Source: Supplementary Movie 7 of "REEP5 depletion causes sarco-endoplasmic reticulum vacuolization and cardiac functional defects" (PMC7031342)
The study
The authors ask what REEP5, a membrane protein of the sarco-endoplasmic reticulum, does in heart muscle cells. They reduce or remove it in cultured mouse cardiac myocytes, in mice and in zebrafish embryos, and examine the cells, the hearts and the circulation.

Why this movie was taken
It belongs to the zebrafish CRISPR/Cas9 experiments, in which one-cell embryos were injected with Cas9 and a gRNA against exon 3 of reep5, at three doses (1X, 2X, 3X). This movie looks at the trunk rather than the heart. Two embryos at 96 h post fertilization are shown side by side: left, an embryo injected with the 1X gRNA dose; right, a control embryo. It is a bright-field movie with no fluorescent marker; the zebrafish movies were taken on a Zeiss AXIO Zoom V16 at 63x. The frames carry no labels, clock or scale bar, and the frame interval is not stated.

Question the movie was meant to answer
How does blood circulation in the trunk of the reep5 gRNA-injected embryo compare with that in the control?

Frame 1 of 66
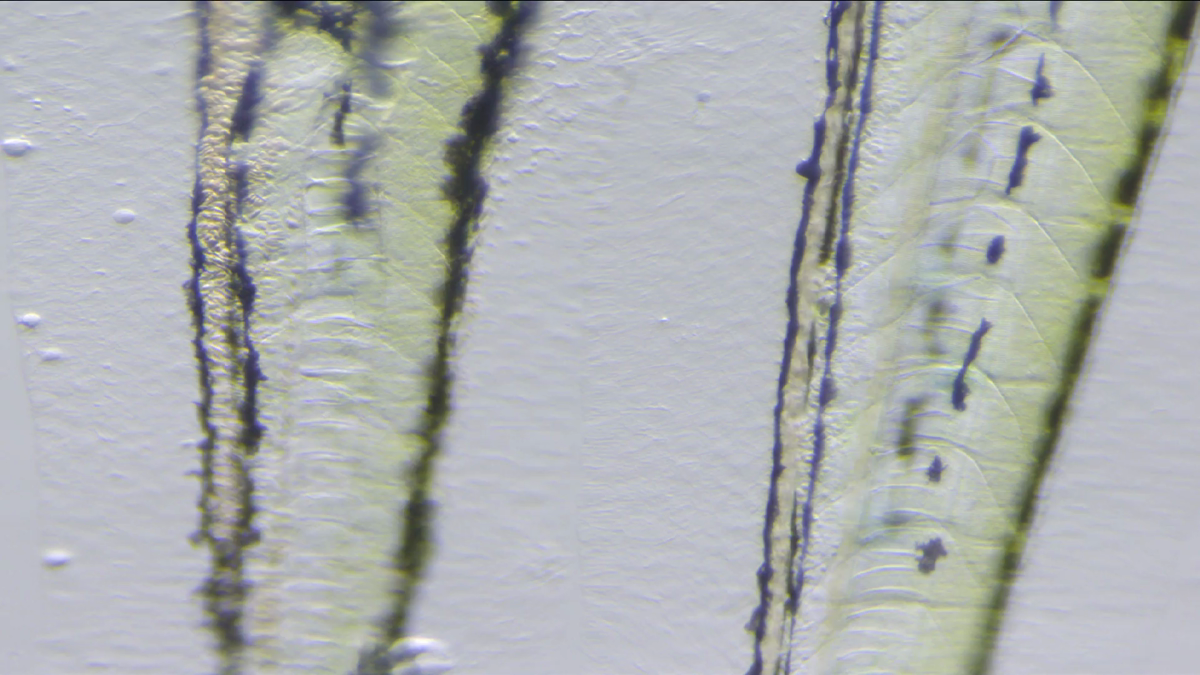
These are the trunks of two 96 h zebrafish, their muscle blocks divided by chevron-shaped myosepta around a central notochord, whose large vacuolated cells show as stacked arcs. Dorsal melanophores line one edge; ventrally, melanophore rows flank a pale band that is probably the axial vein. A second pale strip under the control's notochord is probably the main artery. Normally, each ventricular beat drives erythrocytes tailward through this artery, and they return headward through the vein. Erythrocytes are visible without a label, so the trunk gives an indirect readout of cardiac output.

The experiment asks whether disrupting reep5, at the lowest gRNA dose, compromises that flow. REEP5 helps shape the sarcoplasmic reticulum, and its deficiency weakens contraction in heart muscle (PMC11265427), so impaired heart cells could plausibly pump poorly. Injected embryos are typically mosaic, so some cells may keep functional REEP5.

Both embryos have formed somites and a notochord. The venous blood columns are about equally wide, but the injected embryo's is coarsely granular, as if packed with resolvable cells, whereas the control's is smoother. This could mean slow or pooled erythrocytes in the injected embryo and fast-moving, blurred cells in the control, but tilt or focus could contribute. One still cannot establish flow; the coming frames must show whether those cells move.

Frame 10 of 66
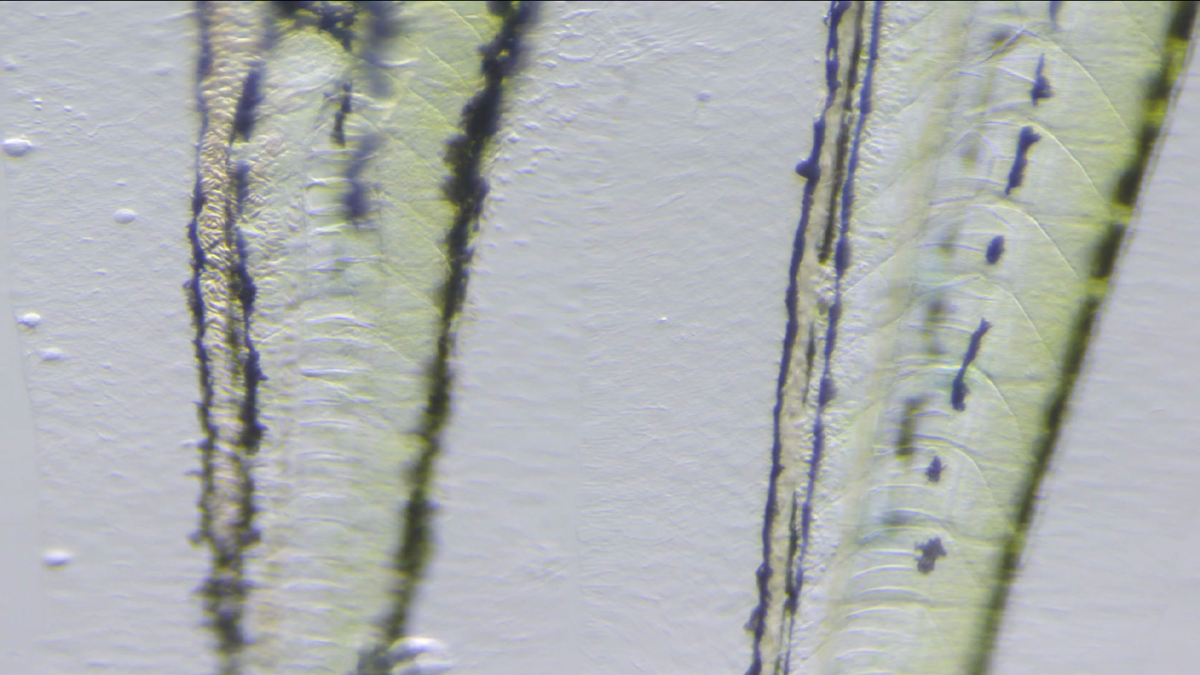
Blood in the injected embryo's vein creeps headward: packed erythrocytes keep their neighbours from frame to frame while the whole column advances less than half a vein width in nine frames. It moves in steps, nearly halting around frames 4, 7 and 10 without turning back, so a regular pulse, probably the heartbeat, still reaches the vein. Complete stasis and in-place rocking are both ruled out. The steady melanophores, notochord and myosepta show that this is blood, not the body.

Under the notochord, the injected embryo's artery also carries cells, tailward and only about one artery width in the same period.

In the control's vein, no arrangement of cells survives from one frame to the next, although the tissue beside it stays nearly unchanged. Its erythrocytes are therefore replaced or blurred between frames, as expected of fast flow. Since both embryos share each frame, the contrast is one of blood speed: the injected embryo has slow but continuing circulation. Neither trunk twitches, so skeletal muscle contraction is not visibly pushing the blood along.

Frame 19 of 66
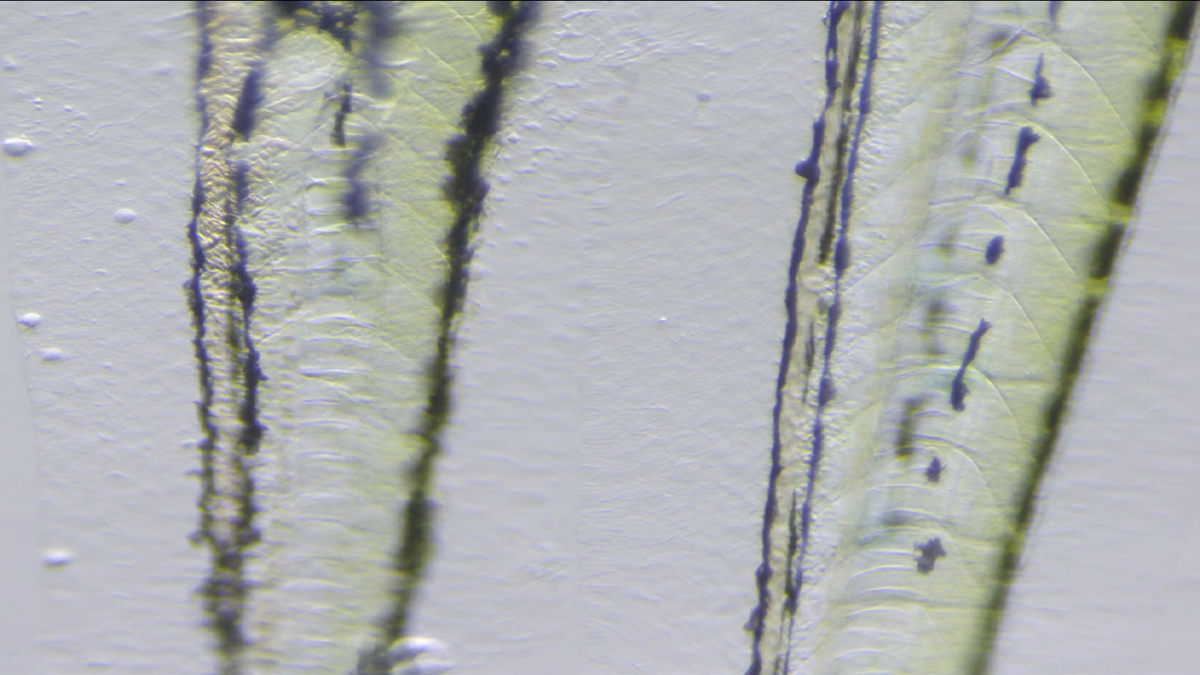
The injected embryo's arterial and venous columns keep moving in opposite directions, tailward under the notochord and headward in the ventral vein. The vein again advances less than half its width over nine frames, with near-stops around frames 10, 13 and 17. The artery moves more smoothly, a little over one artery width, without the vein's three-frame rhythm. In models of the normal trunk, arterial flow is the more pulsatile of the two (PMC10721208), so this damped artery suggests that little of the ventricular pulse reaches it directly.

The vein neither empties nor fills, so cells entering this stretch roughly balance those leaving. Crowding here is slow transit of packed cells, not a trapped pool.

The control's vein and artery renew their contents between frames, far beyond the change in neighbouring tissue, so blood is streaming through both too fast to follow. Heart, vessel resistance or blood-cell load could each slow the injected embryo's blood; this view does not separate them.

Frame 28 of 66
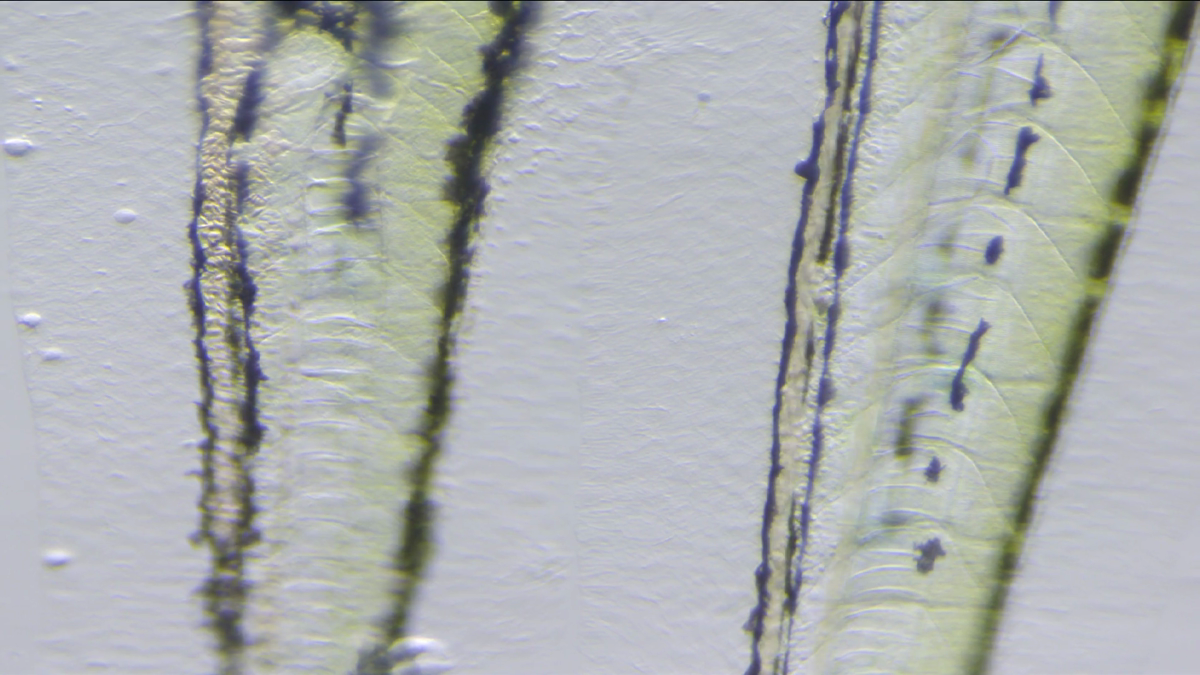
The injected embryo's artery is being fed at least partly backward. Cells in intersegmental vessels that join it run from the dorsal side of the trunk down into the artery, then slow and turn tailward. Such artery-linked vessels normally carry blood the other way, from the artery up to the dorsal longitudinal vessel, while separate venous ones bring it down to the vein (PMC10721208). When a group of cells comes down the most headward of these vessels around frames 23 to 25, the artery quickens and covers about one and a half artery widths in nine frames. Weak direct inflow from the heart would let this collateral route dominate.

The dorsal longitudinal vessel carries cells tailward and could be the source. The vein keeps creeping headward in steps, advancing half its width.

In the control, axial blood is again replaced between frames. Its vein turns more mottled about every third frame; pulsatile flow would do this, but so could compression, so I cannot count its heartbeats from texture.

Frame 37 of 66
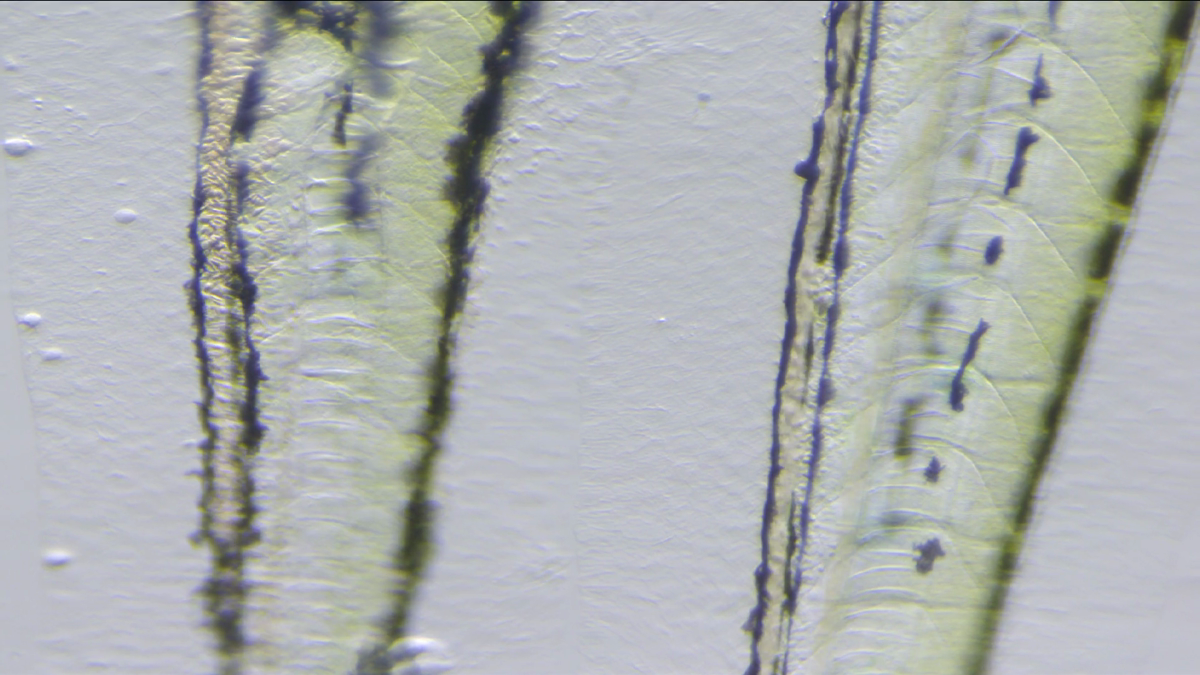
Arterial flow in the injected embryo slows: after the surge before it, the column moves less than one artery width in nine frames, its slowest stretch so far. Blood keeps coming down the intersegmental vessels into it, so the artery does not stop. The vein does not slow with it, advancing about half its width with near-stops around frames 30, 33 and 36; the halt at frame 33 is almost complete, and flow resumes at once. Artery and vein are therefore not moving in step here. The vein's regular stepping probably comes from the beating heart at its headward end, whereas arterial speed varies slowly with supply.

The control's venous texture swings between smooth and mottled while adjacent tissue holds still, and no cell group persists from one frame to the next. Its blood remains too fast to follow, so the large difference in axial flow between the two embryos persists through this slow spell and is not due to it.

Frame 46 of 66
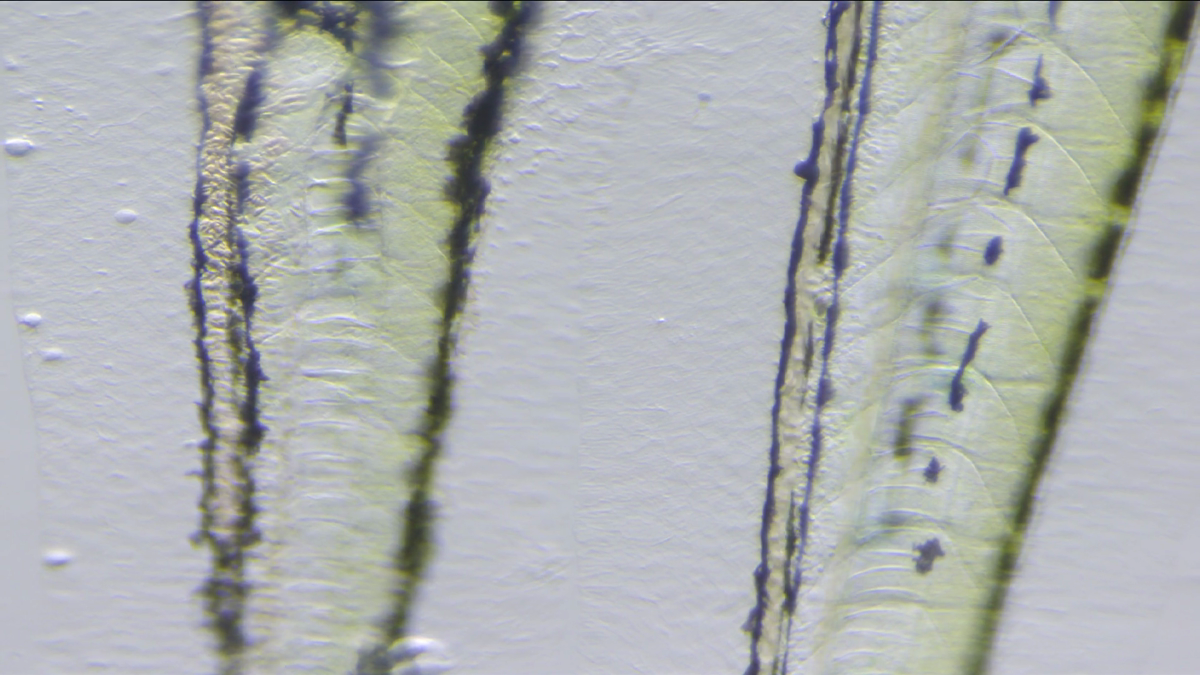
Blood moves faster in the fine intersegmental vessels than in the injected embryo's axial vessels, so the microcirculation is perfused. In the vessel that crosses the artery to drain into the vein, cells move ventrally by nearly half a vein width per frame. A cell-free stretch of plasma also travels down a more tailward intersegmental vessel toward the artery, so gaps in the cell stream show the same downward direction there.

Two control intersegmental vessels draining into its vein carry cells ventrally too, but at about two vein widths per frame, roughly four times faster. These like vessels in the same frames give the fairest comparison, and it supports reduced trunk flow in the injected embryo rather than a mere difference in focus.

The injected embryo's vein advances a little over half its width, slightly more than at first, still in steps; its artery covers about one artery width. Weak pumping after reep5 disruption is a plausible cause, but the heart is out of view.

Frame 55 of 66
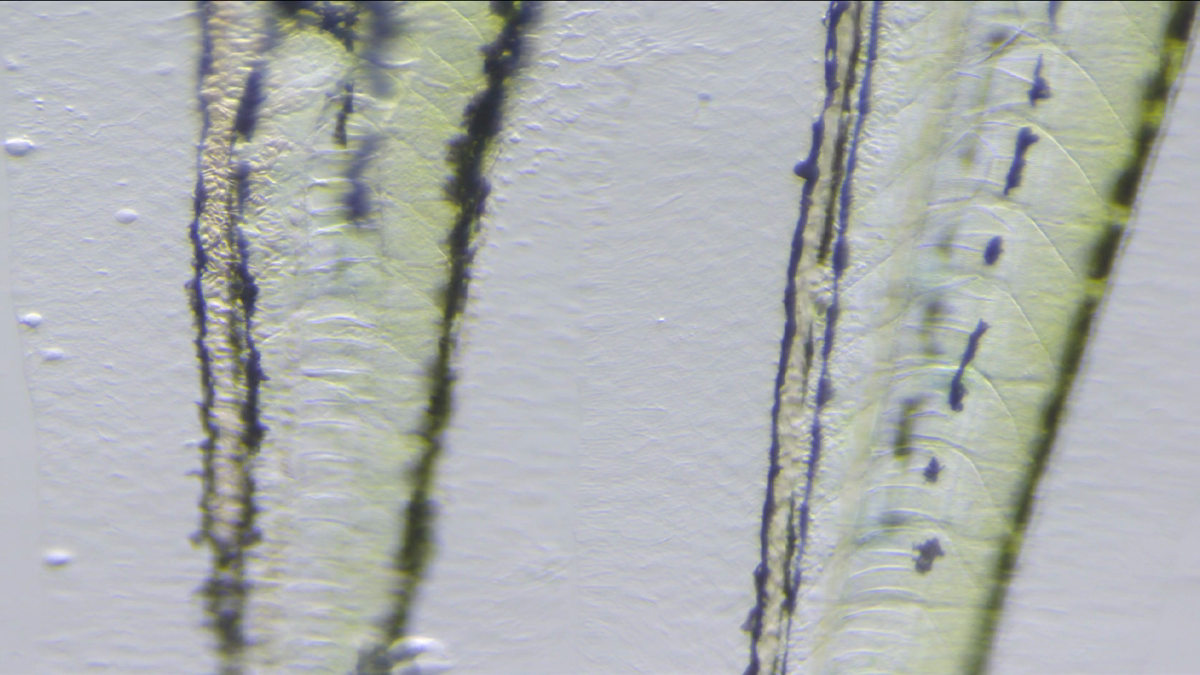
A fresh group of blood cells enters the injected embryo's artery from its most headward visible intersegmental vessel around frames 46 to 48, and the arterial column quickens as they arrive. It covers a little over one artery width in nine frames. This repeated link makes backward filling through intersegmental vessels a better account of the artery's irregular speed than its own heartbeat. Headward of that junction no moving cells show in the short stretch visible, although an out-of-focus stream could be missed.

The vein continues headward by about half its width, slowing near frames 46, 49 and 53 and speeding up between. It neither drains nor swells. The wrinkled tissue just dorsal to it keeps nearly the same texture, so the changing pattern inside the vein is moving blood.

The control's axial blood is again renewed from frame to frame, with no slowing toward the injected embryo's pace.

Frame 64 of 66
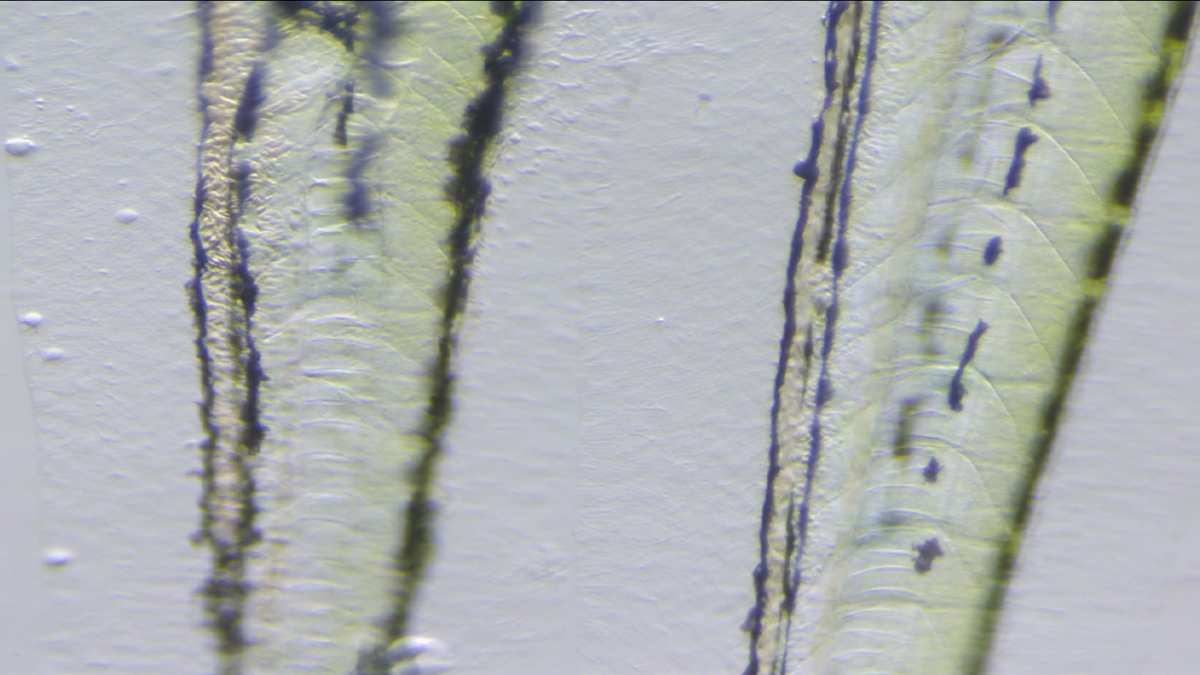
The injected embryo's artery surges once more: around frame 62 cells come down the most headward intersegmental vessel and the column jumps forward, briefly more than doubling its speed before settling. The nearby notochord does not shift with it, and the vein shows no matching surge, so this is an arterial inflow event, not movement of the fish. Such discrete pushes suggest that supply to this artery arrives in packets through the side vessels.

The vein keeps its own rhythm, slowing near frames 56, 59 and 62 and advancing about half its width headward. The wrinkled tissue dorsal to it alters only gradually, far less than the vein does. A few narrow channels at its edge carry slowly moving cells toward the vein or headward, so it probably includes small venous tributaries, but most of it is not flowing blood.

The control's blood still passes too quickly to follow. Slow circulation in the injected embryo is thus sustained, with a weak heart plausible but unseen.

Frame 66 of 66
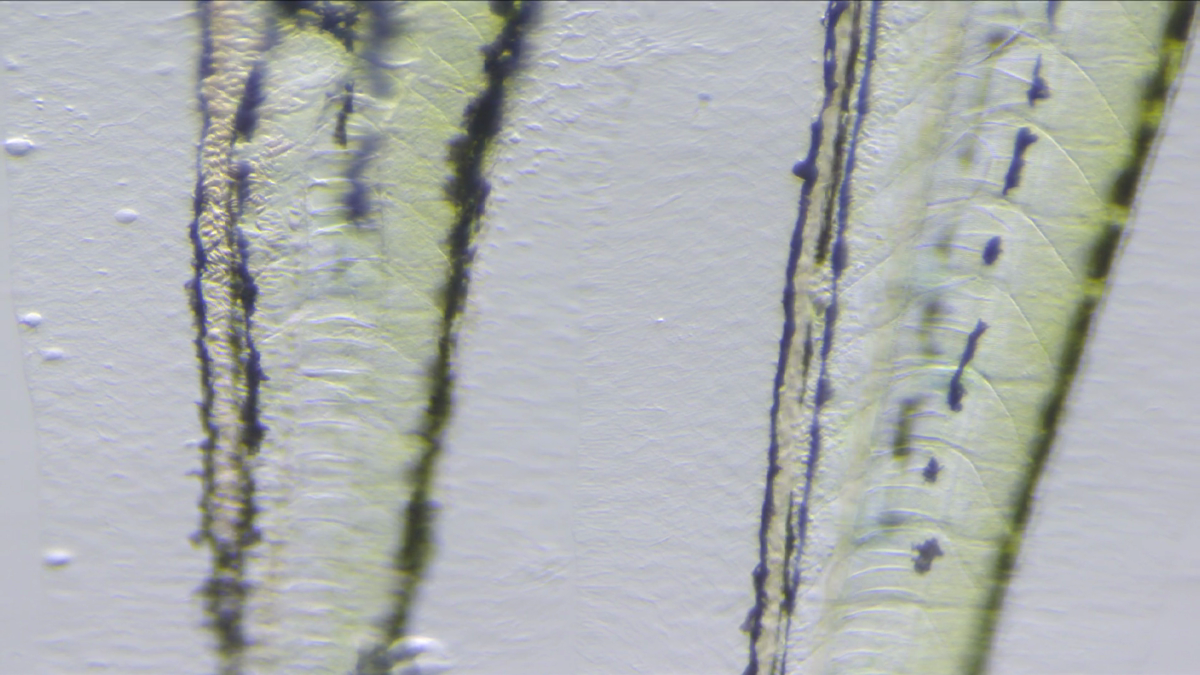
The circulation ends as it began: in these last two frames the injected embryo's vein still moves headward and its artery tailward, both slowly, and no vessel drains or stops. The control's venous texture turns slightly smoother as its fast blood passes.

Across the movie, venous blood in the injected embryo advanced less than four vein widths in some twenty regular steps, while the control's axial blood was replaced between single frames and its venous intersegmental flow was about four times faster. Trunk circulation is therefore reduced but not arrested. The regular venous pulse suggests a heart that still beats rhythmically, while the poorly pulsatile, backward-fed artery suggests weak forward output. If reep5 disruption impairs calcium handling in heart muscle, that is what one would expect, though an obstruction nearer the heart could do the same. Absolute speed is unknown without the frame interval, and one probably mosaic embryo beside one control cannot exclude ordinary variation. Somites and notochord look intact in both trunks, so no obvious gross trunk malformation explains the difference.

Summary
In a zebrafish larva at 96 h, the ventricle pumps erythrocytes tailward through the artery beneath the notochord, and they return headward in the more ventral vein. The trunk therefore reports indirectly on the heart, where REEP5 loss could weaken calcium-driven contraction; in other work REEP5 deficiency lowers cardiac contractility (PMC11265427). The frame interval is unknown, so times are frame numbers.

At frame 1 the two venous columns are similarly wide, but the injected embryo's is packed with resolvable cells and the control's is smoother. From frame 1 to 66 the injected embryo's venous blood creeps headward, less than four vein widths in all, in about twenty regular steps that nearly halt between pulses. Its artery carries cells tailward slowly, with surges near frames 24, 47 and 62 and a slow spell in frames 28 to 37. Cells descend through intersegmental vessels, some into the vein and some into the artery. The control's axial blood is renewed between frames throughout. Neither circulation stops. Both embryos keep chevron myosepta and an orderly notochord, and neither trunk twitches.

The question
The movie shows slower, but not arrested, trunk circulation in the reep5 gRNA-injected embryo. Its venous and arterial cells can be followed frame by frame (frames 1 to 66), moving well under a tenth of a vein width per frame on average. In the control's vein no cell arrangement survives one frame, and its venous intersegmental vessels run about four times faster than the comparable injected one. Because both fish share every frame, the unknown interval does not affect this comparison, and similar column widths argue against a wider vein as the explanation. Absolute speed, control heart rate and cause remain unknown; the heart is out of view. One probably mosaic embryo beside one control cannot establish a reep5 effect.

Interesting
The injected embryo's artery appears to be fed backward. Cells run down artery-linked intersegmental vessels, enter the artery and turn tailward; the artery flows faster beyond these junctions and surges as cells arrive (frames 23 to 25, 46 to 48, 62). Low aortic pressure could let the dorsal longitudinal vessel act as a collateral. Confidence in the direction is fairly high, in the cause low. An endothelial reporter (kdrl:GFP) with labelled erythrocytes (gata1:dsRed), filmed fast from heart to tail, would show where forward aortic flow fails.

The injected embryo's vein pulses about every 3.3 frames, whereas its visible artery hardly pulses at that rhythm (frames 1 to 66). The heart probably beats regularly but ejects little. Confidence is moderate, because sampling so close to the rhythm could disguise a faster beat. Filming the same heart and trunk together at high speed would test it.

The control has a row of separate melanophores along its flank, whereas the injected embryo shows only a few, blurred and near its head end. The difference in view is certain, but a biological cause is doubtful: orientation, ordinary variation or altered pigment-cell placement. Counting both flanks in many genotyped siblings, with reep5 mRNA rescue, would test it.

